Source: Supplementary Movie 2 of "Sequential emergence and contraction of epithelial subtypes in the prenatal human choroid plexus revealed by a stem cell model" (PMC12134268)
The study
The authors turn human pluripotent stem cells (mainly the H1 embryonic line) into choroid plexus epithelial cells in flat culture, using neural induction medium and BMP4. They follow the cells over weeks by staining, live imaging and single-cell RNA sequencing, and compare them with human tissue.

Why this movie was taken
The derived cells grow as three-dimensional islands and carry several cilia each on the apical surface, which faces the medium. This live, untreated culture, at 42 days in vitro (the legend calls it similar to Movie 1, which gives that age), was filmed with a 60x objective in transmitted light (DIC). There is no fluorescent marker; grey levels show optical relief only. Single panel, one focal plane, set on the crater-like floor of an island, where cilia may be seen from the side or end-on. Acquisition was 200 frames per second and the movie is described as 1x; many frames in the file are repeats, so the exact interval is uncertain. No clock or scale bar is printed.

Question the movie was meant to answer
Do the cilia of these cells move at this age, and if so, how?

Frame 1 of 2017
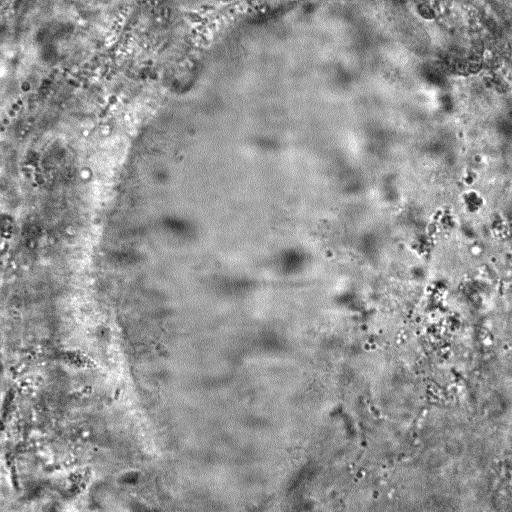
These stem-cell-derived choroid plexus epithelial cells model the sheet that lines the brain's ventricles, secretes cerebrospinal fluid and forms the blood–CSF barrier. In the body, such cells are joined by tight junctions and pump ions, with water following, across an apical membrane carrying microvilli and tufts of cilia. Those cilia differ from the ones on neighbouring ependyma: in other mammals most lack the central microtubule pair, they are thought to be largely sensory, and motility has been reported mainly around birth, as a weaker, less coordinated beat. Whether these human cells assemble working axonemal dyneins at day 42 is therefore a real question, and filming at 200 frames per second is fast enough to catch a beat.

At this moment the epithelium forms an island around a smooth, oval hollow, with a steep wall of cells along one side. The surrounding cells are packed with refractile granules, probably lipid droplets, vesicles or lysosomes. Faint, fine texture fringes the inner wall, and small dots lie near the opposite margin; these could be cilia seen side-on or end-on, but microvilli or granules are equally possible. The blurred dark bodies over the hollow lie out of focus. One still cannot show beating; rhythmic movement in place would separate motile cilia from drifting particles.

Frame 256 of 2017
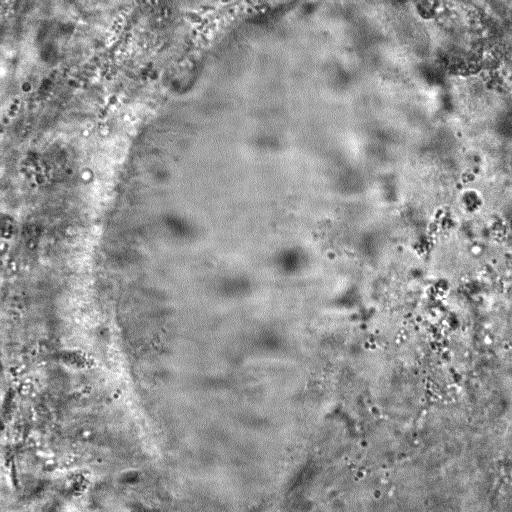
The cells lining the hollow are already moving their cilia, fast. On the floor, a small speckled tuft and its neighbours redraw their dots and strokes between frames only four apart, about 20 ms if the file runs at the stated 200 frames per second, yet each tuft keeps its place. Off the upper part of the steep wall, a dark tip appears for one such step and is gone at the next. That is what cilia anchored at basal bodies and bending through the focal plane would do. Passive thermal motion is an unlikely cause of such large, unceasing changes, so beating driven by axonemal dynein is the better reading, although nothing here tests dynein directly.

The granules inside the cells facing the steep wall are a useful contrast: they keep nearly the same pattern over one such step and reshuffle only gradually. A small group rearranges into a loose chain, and the compact cluster turns over internally without leaving its place, as expected for vesicles or lipid droplets jostling in crowded cytoplasm. The island holds its shape, so the sheet is neither contracting nor remodelling. The blurred bodies over the hollow barely move, but they may be attached, so they say little about flow.

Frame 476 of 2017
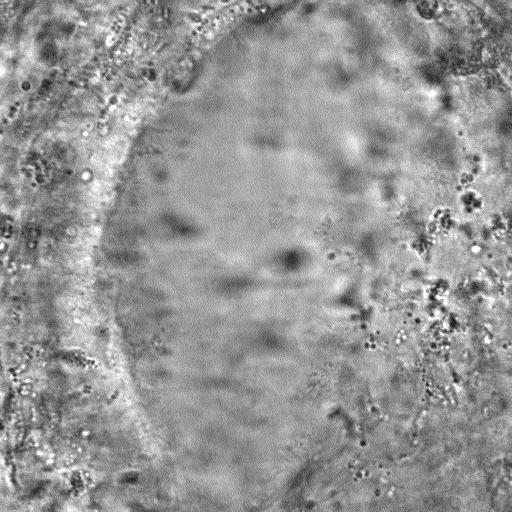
Cilia keep beating on the cells bordering the hollow, and several tufts now show them clearly. The speckled group on the floor resolves into dots and short strokes, patches lower down spread into radiating strokes or collapse to a dark knot from one moment to the next, and fine projections flick off the upper part of the steep wall. A cilium seen end-on makes a dot and one lying in the focal plane makes a stroke, so the alternation within about four frames (some 20 ms at the stated rate) means that single cilia tilt between the two. Neighbouring granules barely change in that time, so stage vibration or a focus shift cannot be the cause. The movement follows no readable cycle and each tuft changes in its own way, which fits a fast, uncoordinated beat.

In the cells opposite the steep wall, the compact granule cluster becomes more lobed while its bright outline stays about as strong. Its granules probably rearrange or turn, and the bright outline could be either a vacuole boundary or an optical halo around dense material. The epithelium and the blurred bodies stay put.

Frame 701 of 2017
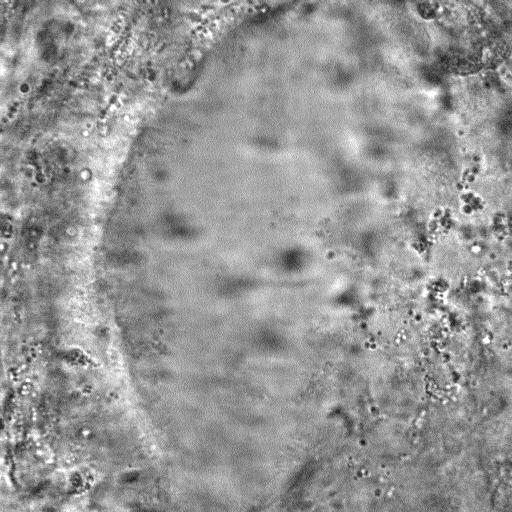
The tufts on the hollow's floor go on beating without a pause. In the speckled group some dots hold their positions over many frames while others appear, shift or stretch into short strokes at every step of about four frames. The steady dots could be cilia cut near their bases, where they bend least, and the changing ones could be the freely moving parts further out. The patch of fine dots beside it, next to a small dark granule, flickers in the same way and is probably another ciliated cell. The projections on the upper wall still come and go within single steps, so their presence in any one frame only catches a phase of movement. The tufts do not change in step with one another, and no common power stroke emerges.

In the cells opposite the steep wall, the compact granule cluster tightens, then loosens into separate lobes, and its neighbours jostle without net transport. These organelle movements are far slower than those of the cilia. The island and the blurred bodies hold their places.

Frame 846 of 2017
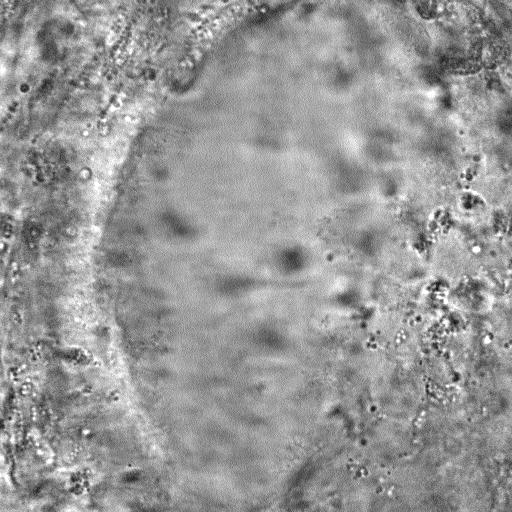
The cilia keep moving at the same brisk, irregular rate. The speckled tuft passes from dots to a slanted stroke and back within a few frames while keeping its place, and the projections off the upper wall flash in and out of focus singly. The patch lower on the floor alternates between parallel strokes and dots over equally short steps. These quick returns show that cilia are swinging repeatedly, which one slow drift of focus could not produce. The swings share no direction, as expected if the basal bodies of these cells are not aligned, though orientation cannot be measured here.

In the cells opposite the steep wall, the compact granule cluster pulls in its loose lower lobe but keeps a tail on one side, with a similarly bright outline throughout. Further down the same cell group, a second, larger rounded body becomes more distinct, with granules packed inside and a bright edge on one side. Large lysosomes or autophagic vacuoles are plausible for both, but without a marker that is a guess, and dense granules make bright halos of their own. The epithelium and the blurred bodies stay put.

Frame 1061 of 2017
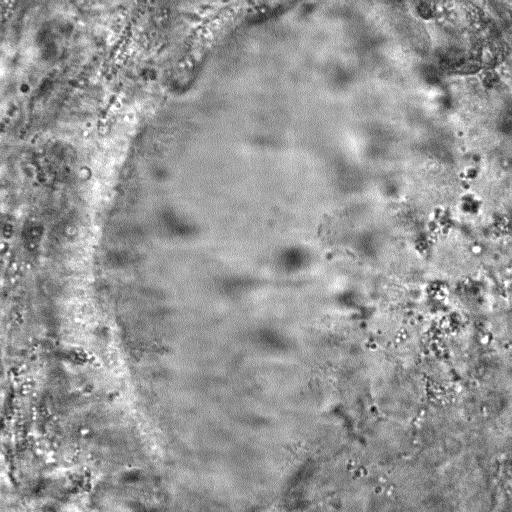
Cilia are now best seen in a small patch beside the dark granule on the floor, where a thin curved strand lies in the focal plane. It shrinks to a dot by the next sampled frame, four frames later, and similar short strands flicker in and out at the same spot during the interval. A single cilium, or a few, bending rapidly through the plane of focus would do this. The speckled tuft close by behaves alike, its dots joining into an arc for a moment and separating again. Active patches occur at some twenty places over the floor and along the wall, so many of the lining cells probably carry motile cilia, although some patches may belong to one cell.

In the cells opposite the steep wall, the compact granule cluster draws together and keeps its bright outline, while the small group above it clumps into a dark knot. The larger rounded body keeps its bright edge. These slow rearrangements fit organelles jostling in confined cytoplasm. The epithelium and the blurred bodies stay put.

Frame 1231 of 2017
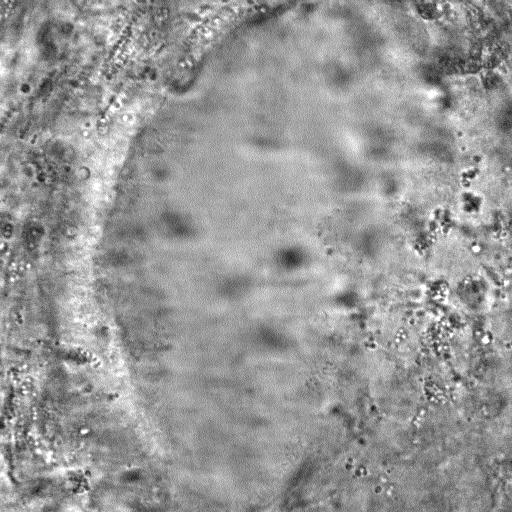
The tufts stay as active as before, although any one frame may happen to catch them looking dotted. In the speckled group and in the patch beside the dark granule, strokes and dots replace one another at nearly every step of about four frames; for a moment a long, thin filament sweeps out from the tuft's edge and is then gone. A filament that appears whole and vanishes so quickly is best explained by a cilium flicking into the focal plane. The dark granule itself wanders slowly by a few of its neighbours' dot widths over the recording so far and is thicker than those dots, so it is more likely a separate particle than a cilium's base. Focus on the surrounding cells changes only slowly, too slowly to make the tufts flicker.

In the cells opposite the steep wall, the larger rounded body keeps its bright edge and looks rounder, while the compact cluster rearranges its lobes inside an equally bright outline. The epithelium and the blurred bodies stay put; with no loose tracer over the tufts, flow remains untested.

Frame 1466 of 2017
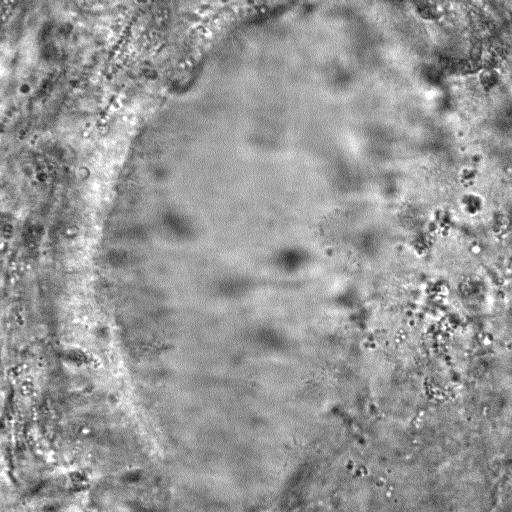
The cilia beat on, and the patch lower on the floor shows the swing particularly well. It turns from a cluster of dots into a fan of parallel, slanted strokes and back again, each change taking about four frames or less, as cilia would if they swung from upright to nearly flat. The strokes in that patch often share a slant at one moment, so cilia on one cell may lean together briefly even though separate tufts do not act in step. The small spray still lower keeps a steady dark spot with finer dots and strokes changing around it. The patch beside the dark granule becomes livelier than earlier, perhaps because more of its cilia come into focus. Another tuft nearer the middle of the floor is at its quietest, so the visible strength of movement varies from tuft to tuft.

In the cells opposite the steep wall, the compact cluster becomes more rounded with its bright outline unchanged in kind, and the larger body remains visible with granules inside. The epithelium and the blurred bodies stay put.

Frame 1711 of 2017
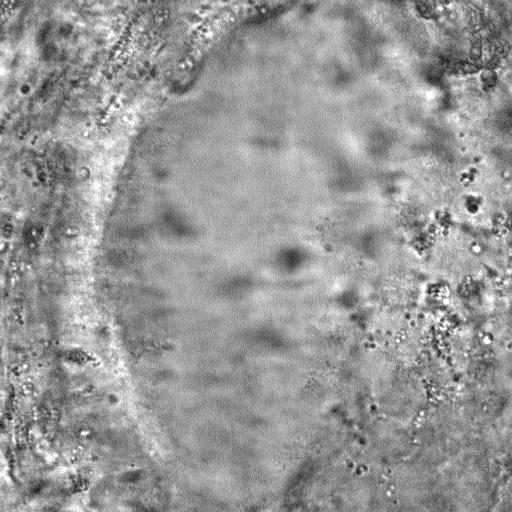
The ciliated cells keep up their irregular beat. The lower floor patch swings between slanted strokes and closely spaced dots within single steps of about four frames, right up to the end of the interval, so a dotted look in one frame is a moment in the movement rather than a new resting posture. The speckled tuft likewise passes through arcs, strokes and scattered dots in quick succession. The mid-floor tuft, quieter before, becomes livelier again. Because bouts of change in one tuft do not line up with those in others, each cell's cilia seem to move independently, and a focus shift acting on the whole field is not the explanation. No single steady rhythm stands out at this sampling, which fits several cilia overlapping or an unsteady beat.

In the cells opposite the steep wall, the compact cluster opens into lobes early and draws together again, while the small group above it rearranges into a short diagonal chain. Such reversals without net travel fit granules jostling or turning in confined cytoplasm. The epithelium and the blurred bodies stay put.

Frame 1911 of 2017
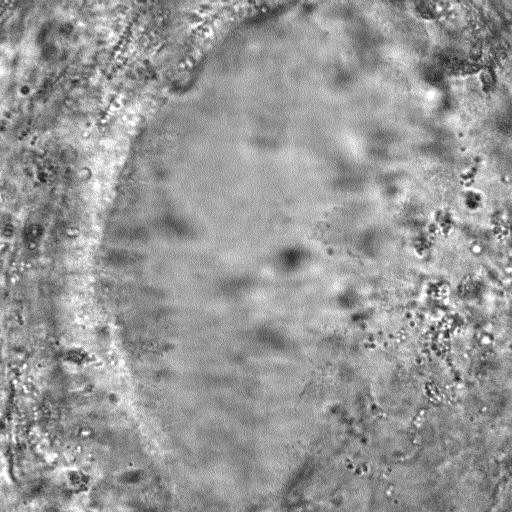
The tufts remain anchored and continue to beat in their separate ways. In the speckled group a thin filament is caught curving out from the base of the tuft for one sampled frame, and on the upper wall a thick dark stroke does the same; both are gone four frames later. The patch beside the dark granule is livelier than at any earlier time, its fine dots and short strands changing at every step, whereas the speckled tuft keeps its earlier level. So the cells show no common rise or fall in activity, though a tuft that drifts slowly into focus would also look livelier. Swings this large and this quick, going on without rest, favour active bending over passive swaying.

In the cells opposite the steep wall, the compact granule cluster becomes its most rounded and dense, inside a bright circular outline somewhat wider than the granules. That shape is compatible with a confined compartment, although a halo could look similar. The epithelium and the blurred bodies stay put. If the cilia move fluid, this movie has no loose particle to show it.

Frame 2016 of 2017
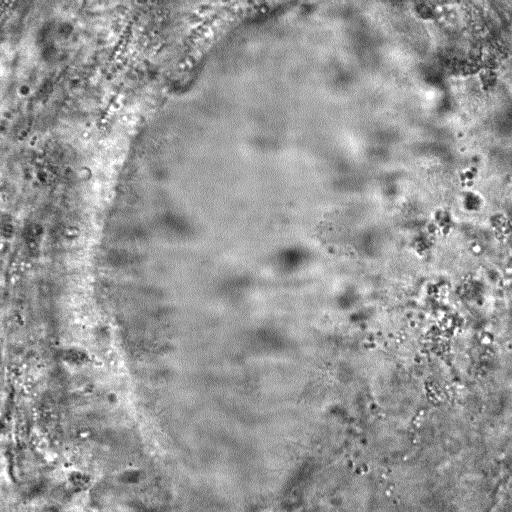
The cilia are still beating when the movie ends. The lower floor patch turns from slanted strokes to dots and back within a few frames, the mid-floor tuft changes its dark knots at every sampled step, and the speckled tuft keeps rearranging its dots in place. The final frame therefore catches arbitrary phases, and the differences it shows between neighbouring tufts are those of cells moving independently.

In the cells opposite the steep wall, the compact granule cluster keeps its bright outline and the small group above it stays in a short, bent chain, with only slight jostling.

Overall, these day-42 cells carry many tufts of anchored cilia that move rapidly, continually and without coordination between tufts. Granules close by keep their pattern over the same short steps, so the motion belongs to the cilia and is probably driven by axonemal dynein, though no inhibitor was used. Beat frequency and stroke direction stay unresolved at this sampling. The epithelium and the blurred bodies hold their places, and without loose tracers, fluid flow was not tested.

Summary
These choroid plexus epithelial cells model the barrier sheet that, in the body, secretes cerebrospinal fluid and bears tufts of apical cilia. Here they form an island around an oval hollow, which keeps its shape throughout (frames 1–2016; about 10 s if the file runs at the stated 200 frames per second). Some twenty separate patches on the floor and wall of the hollow change their pattern continually from the first frames to the last. In each, dots (cilia end-on) and fine strokes (cilia side-on) replace one another within about four frames, roughly 20 ms at that rate, while the patch keeps its place. A curved strand at frame 1061 is a dot by 1065, and the lower floor patch shows strokes at 1429, dots at 1437 and strokes again at 1457. The cilia are therefore anchored, probably at basal bodies, and bend rapidly. Meanwhile, granules in the cells opposite the steep wall rearrange much more slowly, with little net transport, as expected for organelles jostling in crowded cytoplasm.

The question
Yes: at day 42 the cilia move, rapidly and without pause. Over a four-frame step granule-rich cytoplasm keeps almost all of its pattern (correlation 0.97–0.99), whereas the tufts keep clearly less (about 0.6–0.8). Vibration of the field is far too small and focus drift far too slow to explain this. The movement is irregular: the tufts do not change in step with each other, no shared power stroke appears, and no single rhythm stands out. Large, quick swings make dynein-driven beating much more likely than passive swaying, but the movie has no inhibitor control. Frequency and stroke shape are not resolved when only every fourth frame is compared. Every original frame, exact timing and dynein-inhibited or ATP-depleted cells would settle both.

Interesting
First, the tufts beat independently and differ in vigour: the patch beside the dark granule becomes livelier late in the movie, while a mid-floor tuft quietens near frames 1231–1466 and recovers. Cells may lack a common polarity, as in mouse choroid plexus, where transiently motile cilia beat with low frequency, small amplitude and random orientation (PMC4325912). My confidence is moderate for independence and low for differing vigour, because slow focus drift changes what is visible. Staining basal feet and imaging at several depths would test it.

Second, motility may be a passing stage. In the paper's 110-day culture, the circled cilia keep almost the same outline over its 100 frames, and mouse choroid plexus cilia lose motility in the two weeks after birth (PMC4325912). My confidence is moderate, because the recordings differ in timing and view. Filming one culture weekly, with dynein staining, would test it.

Third, the blurred bodies over the hollow hardly move although cilia beat nearby. Uncoordinated cilia may stir fluid locally rather than propel it. My confidence is low, because the bodies may be attached and no loose tracer is present. Tracking fluorescent beads near the tufts, with and without a dynein inhibitor, would test it.

